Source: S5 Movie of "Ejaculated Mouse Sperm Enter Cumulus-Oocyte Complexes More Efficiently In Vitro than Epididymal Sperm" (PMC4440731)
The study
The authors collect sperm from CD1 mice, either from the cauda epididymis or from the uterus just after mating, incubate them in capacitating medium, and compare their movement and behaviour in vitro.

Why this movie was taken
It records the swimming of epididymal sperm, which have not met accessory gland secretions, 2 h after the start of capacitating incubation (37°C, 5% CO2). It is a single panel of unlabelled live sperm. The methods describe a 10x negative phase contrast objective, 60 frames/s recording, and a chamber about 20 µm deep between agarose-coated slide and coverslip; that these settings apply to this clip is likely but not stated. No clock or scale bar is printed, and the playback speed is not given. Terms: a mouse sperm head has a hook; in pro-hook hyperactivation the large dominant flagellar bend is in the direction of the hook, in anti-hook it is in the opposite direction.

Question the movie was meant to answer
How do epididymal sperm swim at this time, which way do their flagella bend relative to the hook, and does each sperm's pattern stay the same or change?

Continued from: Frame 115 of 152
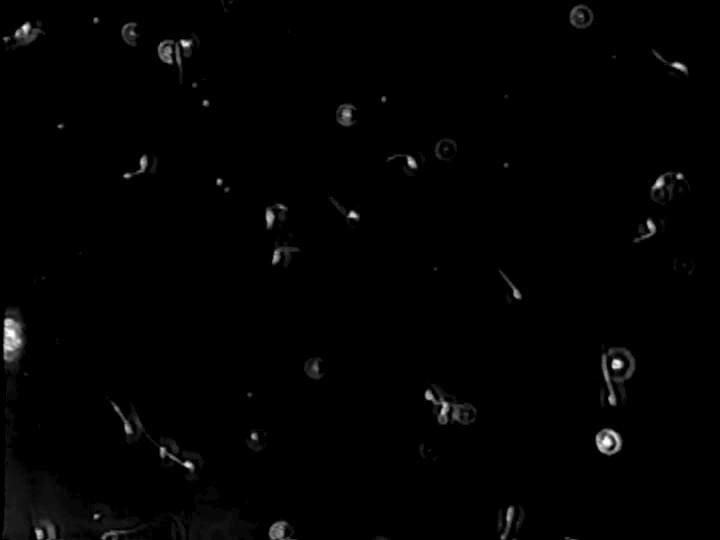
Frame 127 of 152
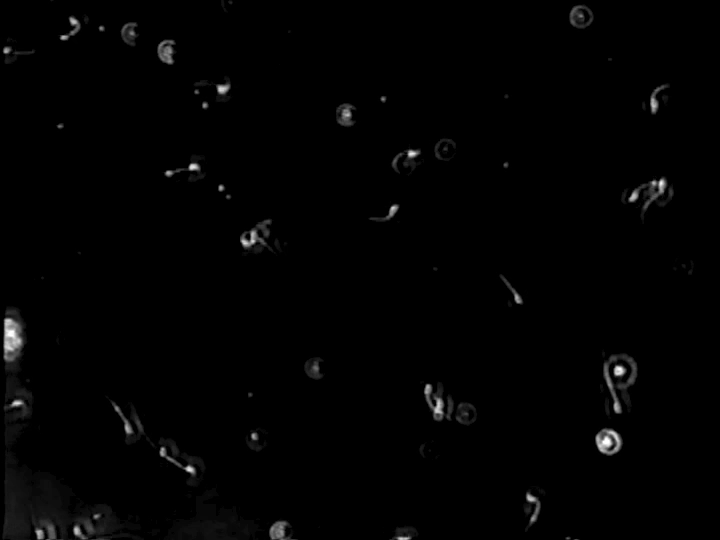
The two sperm that had separated near midfield meet again, so their parting did not last. They close the gap within about four frames, overlap with their heads close together, briefly lie almost parallel, and are still together at the end, their flagella bending throughout. My "do not stick firmly" therefore fits only that separation; converging paths, fluid drawing them together or weak head adhesion could explain the reunion. In other work, mouse sperm usually attach to each other at the head, often involving the apical hook (PMC4354980).

Deep bending and travel again separate in neighbouring cells. The sperm beside the upper-middle ringed sphere reverses its arch, then curls almost into a ring and stays curled for about six frames, with little net progress. Such tight bending fits hyperactivation, possibly Ca2+-driven. The one just below it swings its head through smaller arcs and moves steadily on.

The upper-left pair slides from overlap into an end-to-end line and parts, while another sperm leaves its ringed sphere, so these contacts were brief. The clump keeps its members but moves clear of the faint ringed sphere; the straight cells stay inactive.

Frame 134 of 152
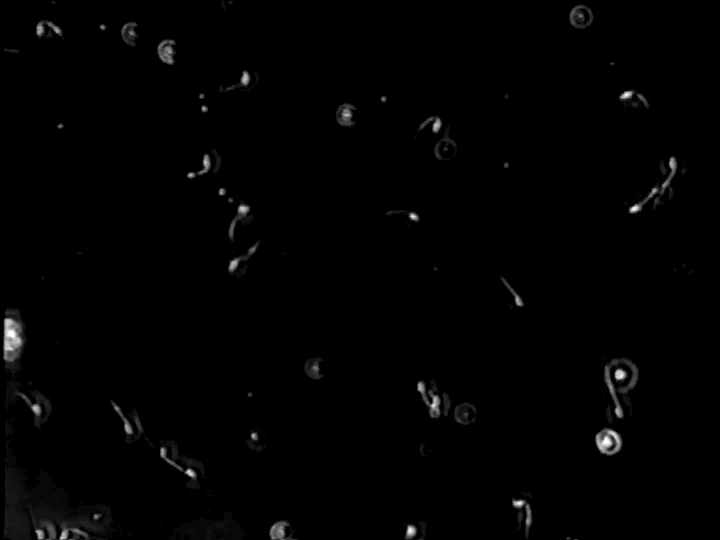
The two sperm near midfield part again while still beating, so their reunion was temporary too. From near overlap they bend into similar arches, their heads move apart first, and by the end they lie clear of each other. Any adhesion must therefore be weak enough for dynein-driven bending to break. A pair at the right likewise slides from an X into a line, heads pointing opposite ways and rear parts still touching.

The sperm beside the upper-middle ringed sphere opens its near-ring, seems to reverse briefly, then refolds on its original side. It holds that fold for about four frames as it moves on, so "little net progress" was again a phase. Its lower neighbour keeps small swings and steady travel.

A sperm near the lower right edge holds an L-bend throughout, and here the hook is clearest: the head is a crescent whose tip points away from the side to which the flagellum bends. This is an anti-hook bend, which in earlier mouse work went with Ca2+ release from stores, though nothing here reports Ca2+.

Farther left, another sperm goes from nearly straight to a held L-bend. The bead at its rear travels with it while nearby particles barely move; this is probably a retained cytoplasmic droplet, common on cauda sperm.

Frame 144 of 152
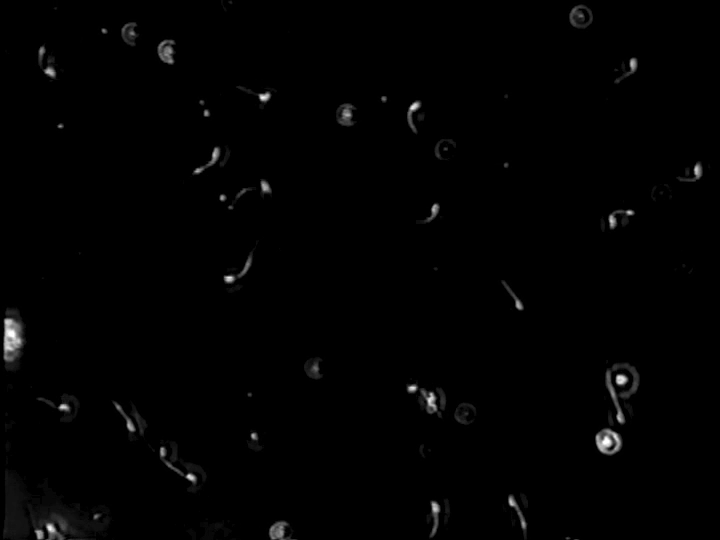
The two sperm near midfield now swim well apart, so whatever held them in their repeated contacts has given way to their own beating. Early on their flagella meet end to end; then each keeps switching sides. The upper cell folds, reverses, refolds and reverses again, about five frames per cycle, while the lower one folds tightly between two reverse bends. The right-hand pair also parts, leaving a faint ringed sphere between its members.

The sperm beside the upper-middle sphere holds a tight curl for several frames, opens, shows at most a shallow reverse bend and curls again to its first side, moving away. That strengthens the case for a biased switch, perhaps Ca2+-sensitive. The sperm near the lower right edge keeps its anti-hook L-bend for most of the interval, its head tip still curving away from the flagellum, then nearly straightens without travelling; a biased switch fits, but tethering could also hold the cell in place.

The rear bead on the left-hand sperm stays visible at the same place as the cell straightens and rebends, which supports a cytoplasmic droplet. The clump's members stay together.

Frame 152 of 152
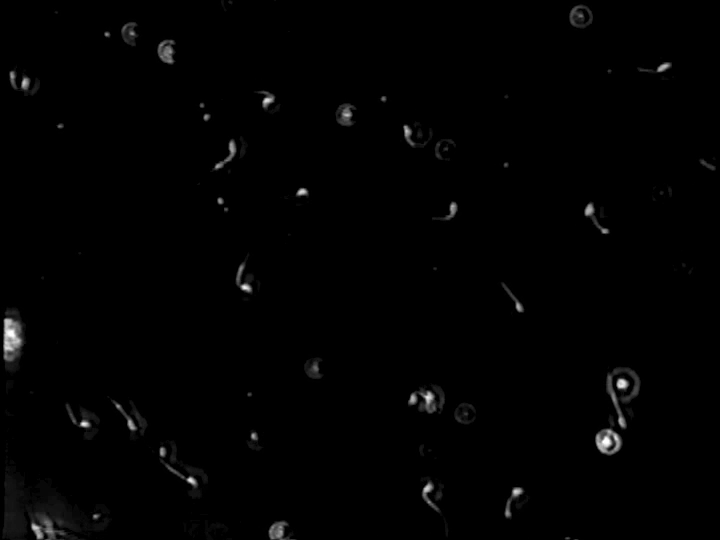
By the end, these epididymal sperm remain vigorously motile but heterogeneous, and most active cells switch bend side unevenly rather than locking to one. The lower of the two sperm that once kept meeting folds to one side, opens through a slight reverse bend and refolds after about five frames, gaining little ground. The upper one arches, straightens, curls the other way and moves on. The cell beside the upper-middle sphere tightens its curl for several frames and only then opens into a wide arc, which fits delayed, perhaps Ca2+-sensitive, dynein switching. Its lower neighbour still alternates and advances; where its head outline is clear, it bends toward and away from the hook in turn.

The sperm near the lower right edge straightens, takes up its anti-hook L-bend again, then straightens and at the very end bends the other way, so even this held bias is not a lock. The left-hand sperm's rear bead persists through straight and bent phases, as a cytoplasmic droplet would. The clump's members stay together and the straight cells stay inactive.

Wide, asymmetric beating suggests hyperactivation in many cells, with varying patterns. The clearest held bends are anti-hook, but most hooks are too small to read, so the Ca2+ source stays unresolved.

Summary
Sliding driven by dynein bends each flagellum, and switching between opposing dynein sets turns bending into travel. Capacitation can raise flagellar Ca2+, which delays or biases that switch and gives wide, asymmetric beats. With no clock, times are frame numbers.

Sperm were beating strongly from the start. One escaped a clump with alternating bends (frames 26–35). Folded and arched cells first looked one-sided, then reversed or loosened their bends (35–62). Rhythms differed: some cells repeated about every third frame, others every five or six (57–78), though sparse sampling may distort this. Two sperm near midfield crossed, parted, met again and separated, beating throughout (94–144). Deep, held curls and uneven switching persisted to frame 152.

Several cells carry a bead at the end of the thick proximal flagellum, probably a cytoplasmic droplet. The straight cells drifted along with loose particles, so they are probably immotile but not stuck to the glass; the spheres that stayed put are. One straight sperm drifted together with a ringed sphere throughout, which suggests adhesion to it.

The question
This movie answers partly. Epididymal sperm at 2 h mostly swim vigorously with wide proximal bends and large head swings. Many look hyperactivated, but progress is uneven.

Bend direction can be read in a few cells. The clearest, near the lower right edge, holds an anti-hook L-bend in most frames from 129 to 150. The C-shaped sperm (13–20), the U-shaped neighbour of the low-centre sperm (13–36) and the far-left sperm (98–106) also look anti-hook, less certainly. The low-centre sperm bends toward and away from its hook in turn (1–21). No clearly readable cell held a pro-hook bend, but most hooks are too small to read, so no proportion can be given.

Patterns change within a cell. The U-shaped neighbour reverses weakly (37–41) and then bends more shallowly (47). The cell beside the upper-middle sphere alternates held curls with openings (121–152). The lower-right cell straightens (144–145), rebends and finally reverses (152). Others, such as the low-centre sperm, alternate steadily while followed. Whether any cell switches its dominant bend between anti-hook and pro-hook remains open.

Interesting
1. Most cells that held a bend for many frames carry the droplet-like bead (U-shaped, C-shaped, far-left, low-left, left-hand and lower-right cells), whereas steady alternators such as the low-centre sperm do not. The cell beside the upper-middle sphere is an exception: it holds curls without a clear bead. I am fairly sure of the beads in the U-shaped, far-left and left-hand cells, less in the others. Retained cytoplasm could stiffen the midpiece or mark incompletely matured cells; both are guesses. The authors' legend for another movie reports pro-hook bending in droplet-bearing sperm; read the same way, one cell there looks pro-hook but another does not, so my anti-hook readings need higher magnification. Scoring droplets, hooks and Ca2+ together would test this.

2. The clump does not beat in place. To frame 103 it moves more than three visible sperm lengths, about twice as far as nearby loose particles, then turns across the drift and clears a stationary sphere by about frame 126. Its flagella may therefore produce net thrust together. I am sure it moves, less sure why. Tracking it against tracer beads, with and without a motility inhibitor, would separate thrust from flow.

3. Two sperm near midfield meet repeatedly without lasting synchrony: out of step while crossing (94–103), mirror-like, then similar in shape (115). Independent rhythms with weak, reversible head adhesion, known in mouse sperm (PMC4354980), or fluid attraction could explain this. I am moderately sure about the lack of synchrony, unsure about the attraction. Faster imaging of many encounters, compared with simulated paths without interaction, would test both.

